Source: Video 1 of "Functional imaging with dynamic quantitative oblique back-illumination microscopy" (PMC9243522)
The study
The authors develop a label-free method that images refractive-index (phase) fluctuations in thick, scattering samples and turns them into a colour map. They test it on living human umbilical cord mesenchymal stromal cells grown on porous microcarriers in a bioreactor.

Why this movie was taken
It shows one microcarrier with attached cells, pipetted onto a slide, with the colour map laid over the phase time-lapse. No dye or genetic label is used. Grey is quantitative phase. Hue encodes each pixel's frequency response, by its position in a phasor plot (tau = 4 s): along one direction, red to yellow is slower and green to blue faster; along another, red to purple runs from slower to faster. Pixels classed as background or bare carrier are uncoloured. The map summarises the whole recording, so colours are not an instant-by-instant readout. Single panel, 40x objective, 1 phase image per second for 8 min; printed clock 1 to 480 sec. No scale bar; microcarriers are about 300 µm wide.

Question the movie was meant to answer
Where on the microcarrier is there dynamic signal, and does its speed differ between or within cells?

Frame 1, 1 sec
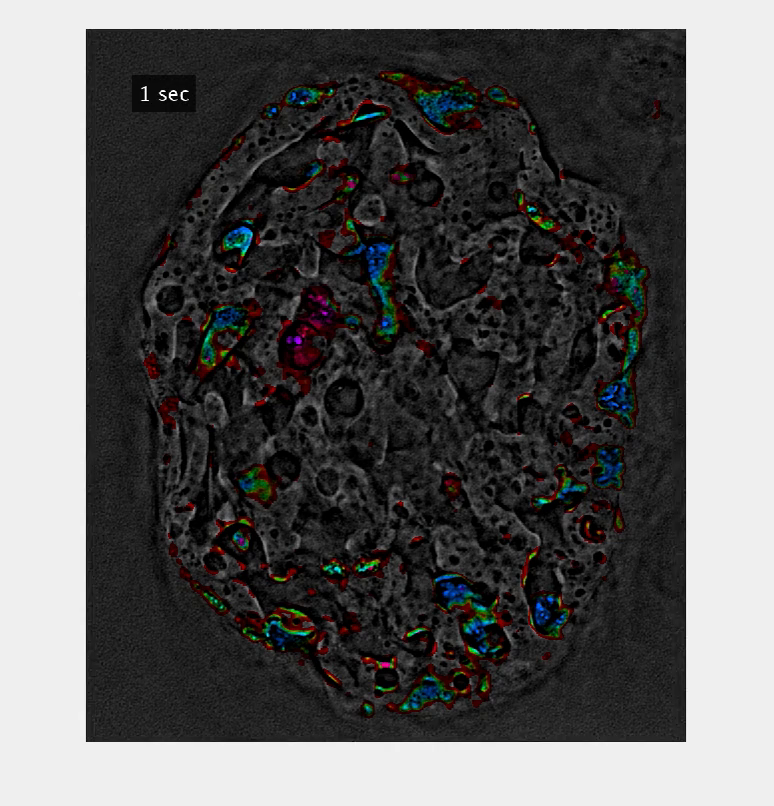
Mesenchymal stromal cells are living on a porous microcarrier, a scaffold that gives these anchorage-dependent cells a surface to grip while they are suspended in a bioreactor. Their contents differ in refractive index, so when motors haul vesicles and mitochondria, or actin reshapes the cell edge, the local phase fluctuates without any label. The experiment asks where such motion occurs and how fast it is; the inert carrier should contribute little.

The cells are attached and in several shapes: some stretch along the carrier's outer edge, others sit in or across its pores, including an elongated, waisted cell in the upper interior. Much of the pitted matrix between them is unclassified, as expected of bare scaffold. Because the map pools all 8 minutes, it already shows that many cells have fast-fluctuating interiors bordered by slower rims. Organelle traffic probably drives the interior signal, and slow edge movement the rims, although slight carrier drift could also produce thin slow outlines along pore walls.

One rounded, two-lobed body left of centre differs: it falls on the second frequency axis, with compact, faster spots in a slower surround. Its contents probably move differently, perhaps as loosely held granules in a stressed or rounding cell, but a single frame cannot establish its health.

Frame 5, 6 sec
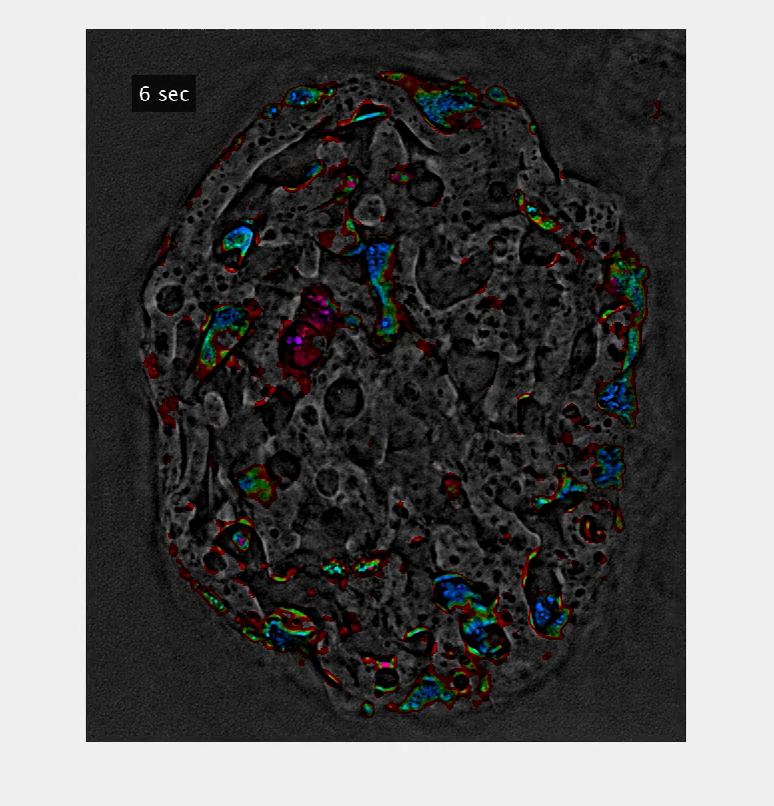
The cells keep their grip and shape over these five seconds: the waisted cell still spans its pore and the cells along the carrier's rim keep their outlines. That fits the slow turnover of adhesions and actin. Mesenchymal stromal cells elsewhere typically crawl tens of micrometres per hour, so they would advance less than about a tenth of a micrometre here.

Inside most cells, the waisted one included, the phase changes no more than it does in bare scaffold, so I cannot yet separate organelle motion from noise. The two-lobed body is different. Its phase already changes clearly more than the scaffold's, most of all in the upper lobe, where small dense granules jitter. Granules there are probably freer to move than organelles in the spread cells. The body neither rounds further nor blebs, so its health remains open.

In the round, unclassified pore next to that body, a lone phase-bright speck shifts by about 2 µm. It is probably a granule or piece of debris diffusing in pore fluid, which gives a useful comparison for confined motion. The scaffold's pores stay in register, so drift is negligible over this interval.

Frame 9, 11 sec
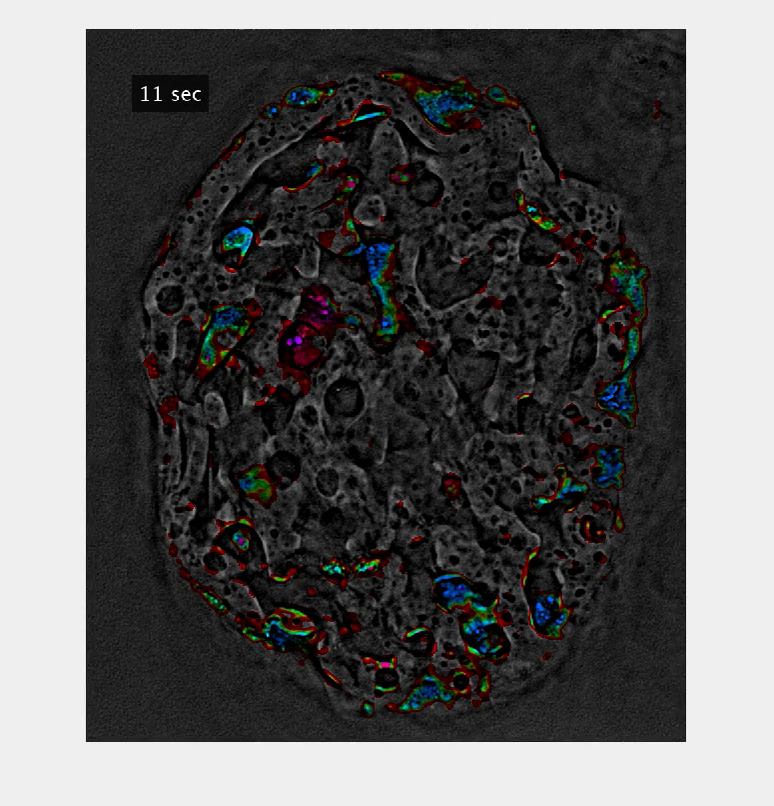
The two-lobed body shows the clearest event: its paired dense spots rock. Between 6 and 11 sec the outer spot of the lower lobe swings about 1 µm while its partner stays put and the spacing between them does not change, so the pair tilts by roughly ten degrees. Two granules joined together or held in one compartment would probably move like this, pivoting about the better-anchored one. There is no blebbing or rounding to show whether this cell is stressed.

The other cells hold their shape and attachments. Interior phase in the triangular rim cell changes slightly more than in bare scaffold, and in the waisted cell hardly more. In fibroblasts, directed vesicle movements run at about 0.5 µm/s and mostly last half a second or less (PMC6125338), so a single run would cover only about a quarter of a micrometre. Such runs would be too short and too brief to see here, and their absence does not mean that transport has stopped.

The speck in the adjacent pore again wanders by a micrometre or more, so free motion would be visible at this scale.

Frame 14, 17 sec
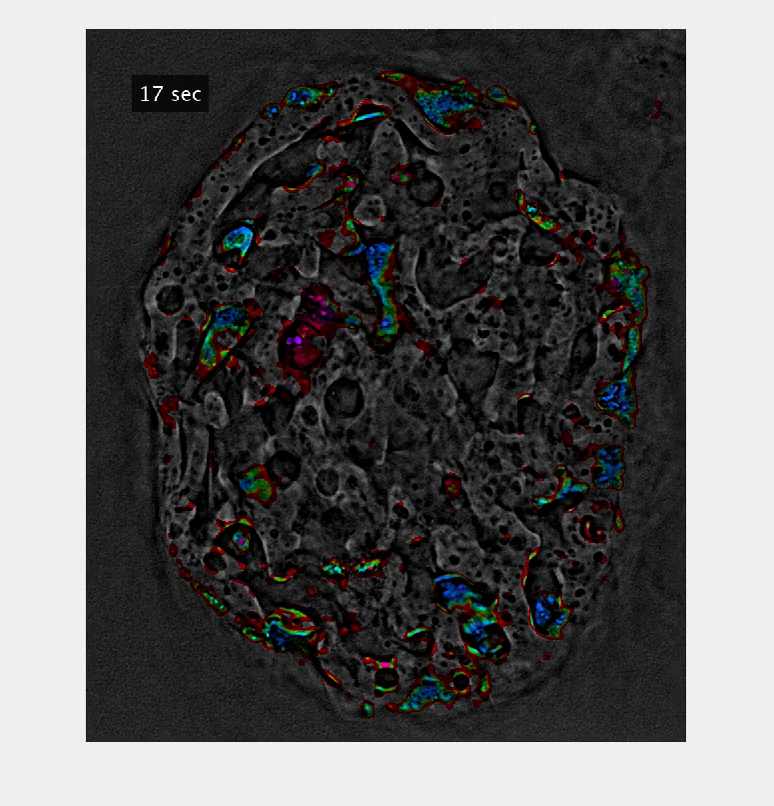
The cells remain anchored and hold their shape over these six seconds. In the waisted cell, a dense spot near the lower end has stayed in place since the start, while the rest of the interior changes barely more than bare scaffold does. The spot is probably a larger or better-anchored body, which I cannot identify. Any jostling of small organelles around it is still close to noise.

The two-lobed body remains the most active. Its upper lobe keeps changing well above scaffold level as small granules jitter, and the paired spots in the lower lobe keep their tilt and spacing with only small wobbles. Meanwhile the speck in the neighbouring pore travels nearly 4 µm. The pair's motion is therefore confined, whereas the speck behaves like a free particle. The body neither blebs nor rounds further.

The neighbouring pore walls hold still, so drift explains none of this. If the cells' slow rims reflect edge movement, it is too gradual to see in six seconds.

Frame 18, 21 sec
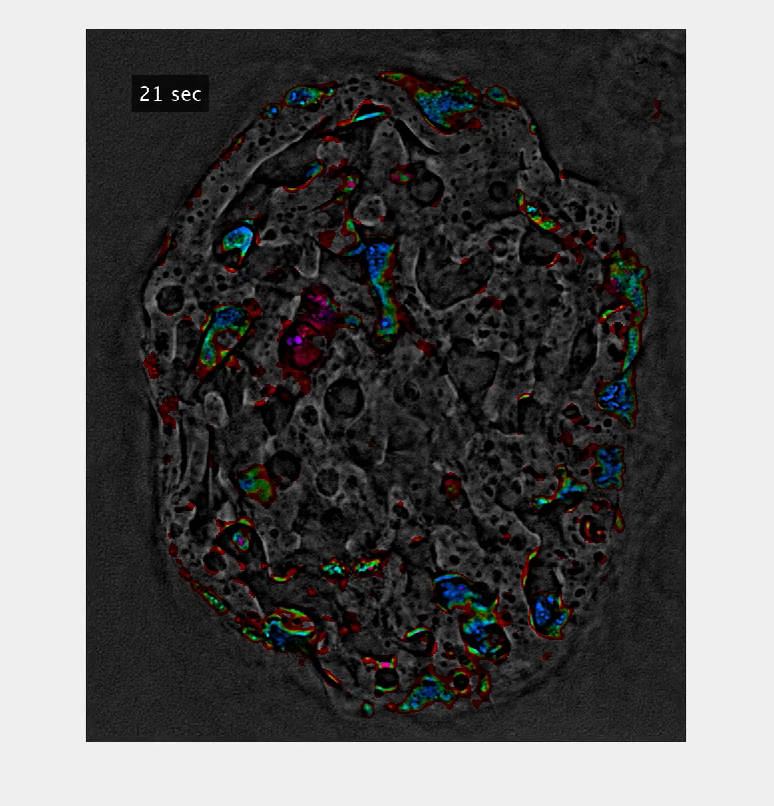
The two-lobed body supplies the one clear change in these four seconds: a bright granule in its upper lobe, visible since the start, dims sharply between about 19 and 21 sec. It probably moves out of focus, since nothing else in the lobe collapses. The paired spots of the lower lobe keep their spacing and tilt, so granules in one body differ in how tightly they are held. With no new blebbing or rounding, its health remains open.

The other cells keep their grip and shape. The waisted cell's interior changes no more than bare scaffold, and its dense lower spot holds its place; the triangular rim cell changes only slightly more. Organelles in these spread cells are probably caught in a stiffer cytoskeletal mesh, where displacements over seconds are too small to resolve. The free speck in the pore meanwhile moves about 3 µm, so the stillness is not a failure to detect motion.

The slow rims need a longer stretch of the recording to test.

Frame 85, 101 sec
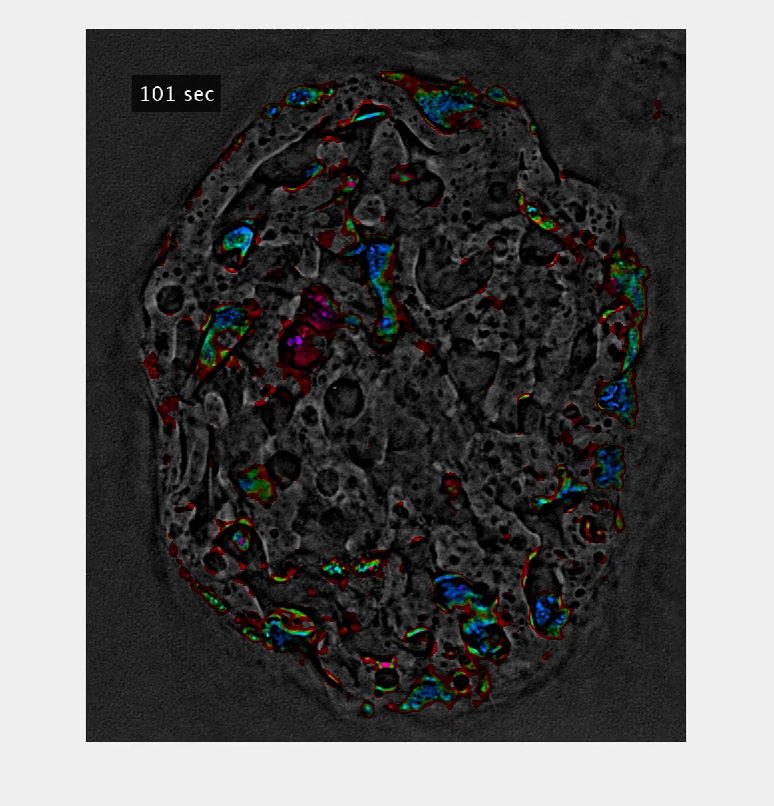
The cells remain attached over 80 seconds, and now their interiors have visibly rearranged. Phase in the waisted cell and the rim cells differs about twice as much as in bare scaffold, and the dense spot near the waisted cell's lower end has crept by a little under a micrometre. This fits slow organelle shuffling by many small steps; in fibroblasts, myosin II activity raises such vesicle diffusion more than tenfold (PMC6125338), although these frames do not show what drives it here.

In the two-lobed body, the paired spots swing further: the outer one tilts to nearly 30 degrees around 53 sec and is back near 11 degrees by 101 sec, while their spacing stays near 5 µm. That favours two linked granules pivoting in a cage or on a tether over free diffusion. The speck in the neighbouring pore keeps roaming over several micrometres, as a free granule would. No blebbing or further rounding appears.

A cell filling a large pore near the carrier's rim begins to draw in one end, by somewhat under 1 µm. Pore walls stay in register, so this is probably a true but slow retraction.

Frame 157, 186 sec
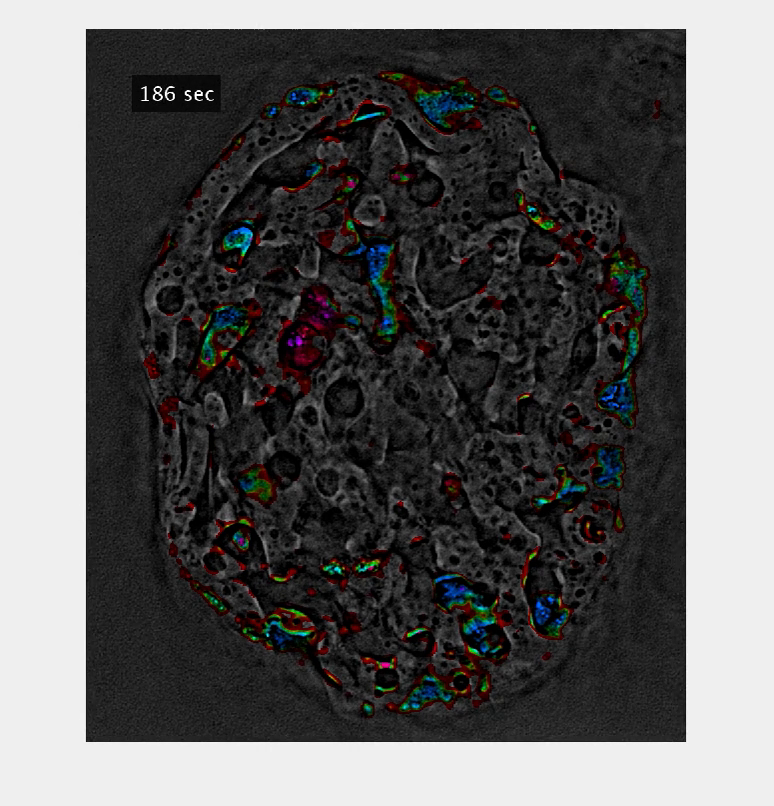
Two cells are now changing shape locally while the rest stay settled. The cell in the large pore near the rim draws its end in by about another micrometre, and its blunt margin becomes ragged, with short processes pointing toward the space it has left. A cell withdrawing from old adhesions would probably look like this, with some contact points released later than others. At the upper end of the waisted cell, one corner dims, while the tip of a neighbouring cell process advances about 1 µm toward it. The first may be slow withdrawal and the second protrusion, though local focus could contribute.

The waisted cell's dense lower spot is still present, crept slightly further along, with altered texture around it. It is therefore held loosely or carried slowly rather than rigidly anchored.

In the two-lobed body, the paired spots keep rocking through some 25 degrees at fixed spacing, with no visible blebbing. The speck in the adjacent pore fades late in this interval, probably drifting out of focus.

A cell crawling at tens of micrometres per hour would have moved one to a few micrometres by now, so these edge shifts are in the range of normal motility. In T cells, ATP depletion slows vesicle motion (PMC7514293); without that test, active and thermal jostling cannot be separated here.

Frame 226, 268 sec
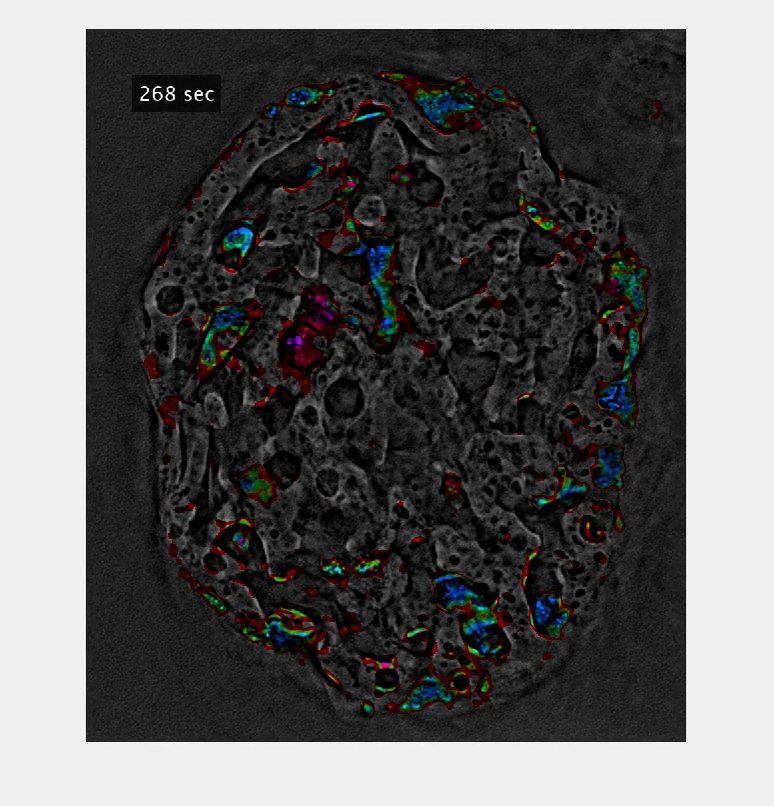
The cell in the large pore near the rim keeps pulling back, by about another micrometre since 186 sec, and its margin is now clearly branched. Contractile actomyosin pulling the cell body in while some adhesions still hold would probably produce that outline. The movement is slow and steady, with no sudden snap.

The waisted cell still spans its pore with concave sides, a shape that adherent cells elsewhere take when actomyosin tension pulls between adhesions. One upper corner keeps dimming, but the neighbouring process that advanced toward it has stopped. Its interior phase differs from 186 sec about twice as much as the scaffold's, without a trackable run, and its dense lower spot stays near its earlier place.

In the two-lobed body, the pair tilts one way and back at unchanged spacing, while finer contrast around it rearranges. It is probably caged or tethered, with smaller neighbours moving faster. No new bleb or further rounding appears, so there is no visible sign of rapid deterioration, but viability remains untested.

Most other cell edges show no clear shift.

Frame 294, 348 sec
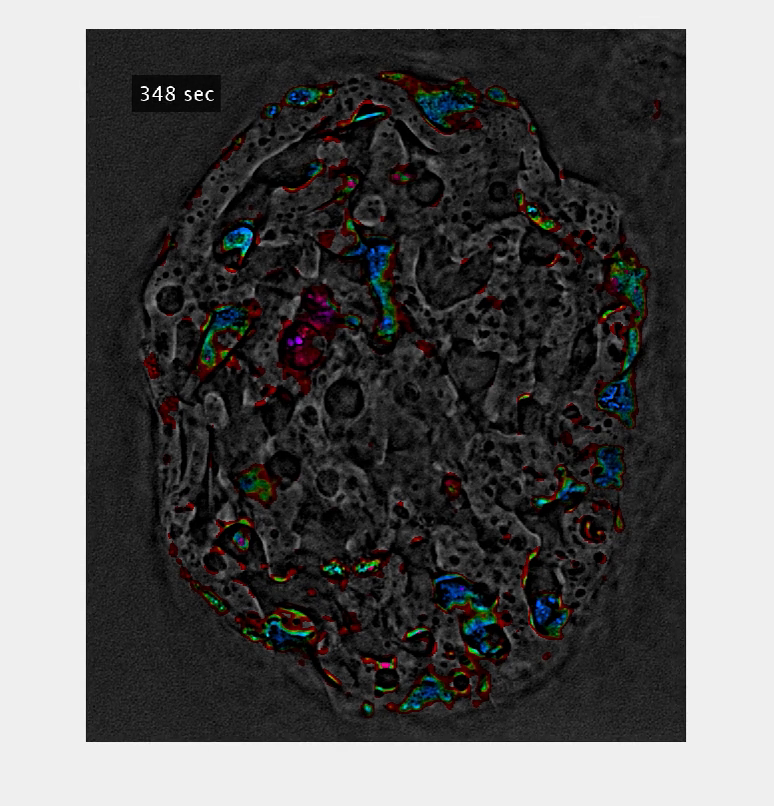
Retraction of the pore cell near the rim is slowing: its edge comes in by less than a micrometre since 268 sec, leaving an indented, branched margin about 3.5 µm from where it began. That averages some 0.6 µm per minute, within the range at which stromal cells typically crawl. Whether the whole cell is moving or only this end is being withdrawn cannot be decided, because its far side merges with neighbouring material.

In the waisted cell, the phase grain changes only modestly over the last 20 seconds but more clearly since 268 sec, so its contents are probably rearranging gradually by many small steps. Its flank below the upper corner shifts inward by about half a micrometre, so this end seems to be narrowing slowly, although focus could add to that.

In the two-lobed body, the paired spots still rock at nearly constant spacing after almost six minutes, and no bleb or collapse appears. Here the contents change about as much in 20 seconds as in 80, whereas in the spread cells difference keeps building. The body's motion is therefore quicker but bounded, which fits granules caged or tethered in a softer interior.

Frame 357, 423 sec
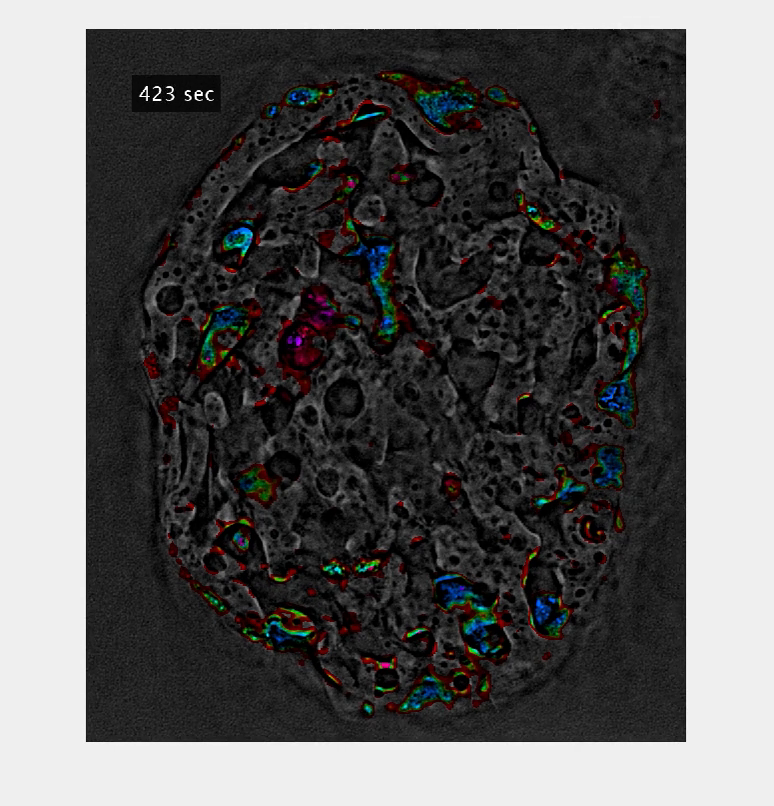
The cells settle into their new outlines while contents keep rearranging. The pore cell near the rim holds its retracted, branched margin with no clear further withdrawal, so that episode seems to have paused, perhaps where the remaining adhesions balance the pull. The waisted cell's upper corner continues to draw in, by about another half micrometre, and dims; a slow withdrawal from the pore wall is the likeliest reading, with focus change as the alternative. Phase grain inside it differs modestly from 348 sec, without a trackable run.

In the two-lobed body, the paired spots have kept their partnership for about seven minutes, yet the outer one keeps swinging around its partner and the pooled map places both toward the faster end of its second axis. They therefore move quickly about fixed positions, as granules in a cage, a gel or on a short tether would. Thermal motion could drive such rocking even in a dying cell. The absence of new blebs or collapse argues against rapid deterioration but does not show that the cell is healthy.

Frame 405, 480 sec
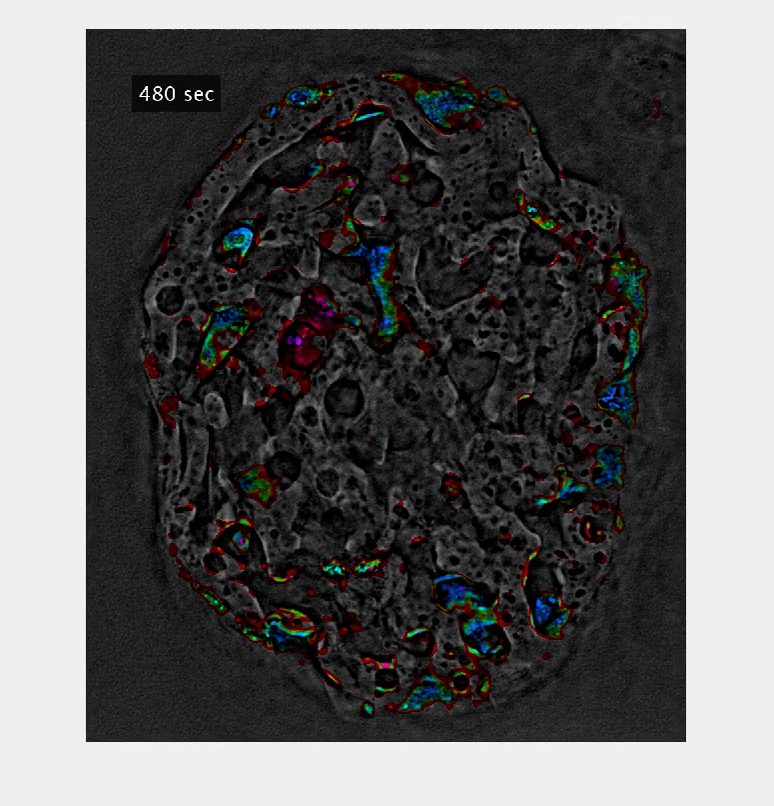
The cells end the recording still gripping the scaffold, but not quite as they began. One cell in a large pore near the rim has drawn an end in by about 3.5 µm and kept a branched margin, and the waisted cell's upper end has narrowed by a micrometre or so. The waisted cell's dense lower spot is still there, having crept about 2 µm in eight minutes. Most other outlines show no clear net movement. In the two-lobed body the paired spots still rock at fixed spacing, with no new bleb or collapse, so confinement in a cage, gel or tether fits, with viability untested.

Over the full eight minutes, dynamic signal lies mainly in cells on the rim and in pores, and its speed differs both ways: the map gives many cells fast interiors with slower borders and gives the two-lobed body a distinct response. In the phase itself, that body renews its pattern within tens of seconds, while spread cells change little over seconds and keep diverging for minutes. Confined organelle and cytoskeletal jostling probably drives both. The slow rims could be gradual edge movement, thin cell margins or slight scaffold drift. Separating active from thermal motion would need ATP depletion.

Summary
Mesenchymal stromal cells grip a porous carrier. Organelle, cytoskeletal and edge movements alter local refractive index, so phase fluctuates without a label. From 1 to 21 sec, most cells change little more than bare scaffold; only the two-lobed body is plainly active, with paired dense spots rocking and an upper-lobe granule dimming. From 101 sec onward, interiors of the spread cells look progressively rearranged, probably through many small motor-driven and thermal steps. A dense spot in the waisted cell persists throughout and creeps about 2 µm.

Two cells also change outline. One in a large pore near the rim draws an end in by about 3.5 µm, mostly between 50 and 350 sec, leaving a branched margin. The waisted cell's upper end narrows by a micrometre or so as one corner dims. No cell visibly divided, detached or blebbed. Scaffold drift is only about 0.2 µm over the recording, too little to explain these shifts. In an unclassified pore next to the two-lobed body, a speck roams freely for about three minutes, then is seen only intermittently. Distances assume a carrier 300 µm wide.

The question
The movie answers partly. Dynamic signal concentrates in cells on the carrier's rim and in its pores, while most bare matrix is unclassified; the roaming speck shows that unclassified does not always mean motionless. By the map, speed differs within cells, with fast interiors and slower margins, and between cells, with the two-lobed body on the second frequency axis. Any frame, such as 1 sec, shows this, because the map pools all eight minutes; it cannot show when speeds changed. The phase images support the difference between cells: the two-lobed body's pattern is largely renewed within tens of seconds, whereas spread cells' interiors are still diverging after several minutes. They do not confirm the map's ranking of interiors over margins. They also do not establish what moves, whether ATP drives it, or whether thin slow outlines are cell margins or drift.

In the paper's companion recording of the same carrier, the two-lobed body again falls on the second axis, while the waisted cell is not seen in its pore. The order of the recordings and any focus difference are unknown, so this shows a repeatable response but not migration.

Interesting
1. Rocking pair in the two-lobed body. The spots stay about 5 µm apart while the outer one swings through roughly 50 degrees, its excursions levelling off by about 20 seconds. It spreads roughly twenty times more slowly than the free speck. They could be linked granules in a cage or gel, in a stressed, dying or simply different cell. Confidence is high for confinement, low for identity. Viability and lysosome or lipid dyes, with faster imaging, would test this.

2. Retraction in a rim pore. The cell's end withdraws at about 0.6 to 0.7 µm per minute, then pauses, and its margin becomes branched. Contractile withdrawal with some adhesions still holding is likely; redistribution of dense cytoplasm inside a fainter edge is the alternative. Confidence is moderate to high for movement, moderate for retraction. A membrane label, with and without myosin II inhibition, would test this.

3. Freely moving speck. Its early spread, roughly 0.5 µm²/s, is what a particle near 1 µm would show in water, so it is probably debris or a released granule in pore fluid. Confidence is moderate. A longer recording at several focal planes would show whether it left the pore or only the focus.

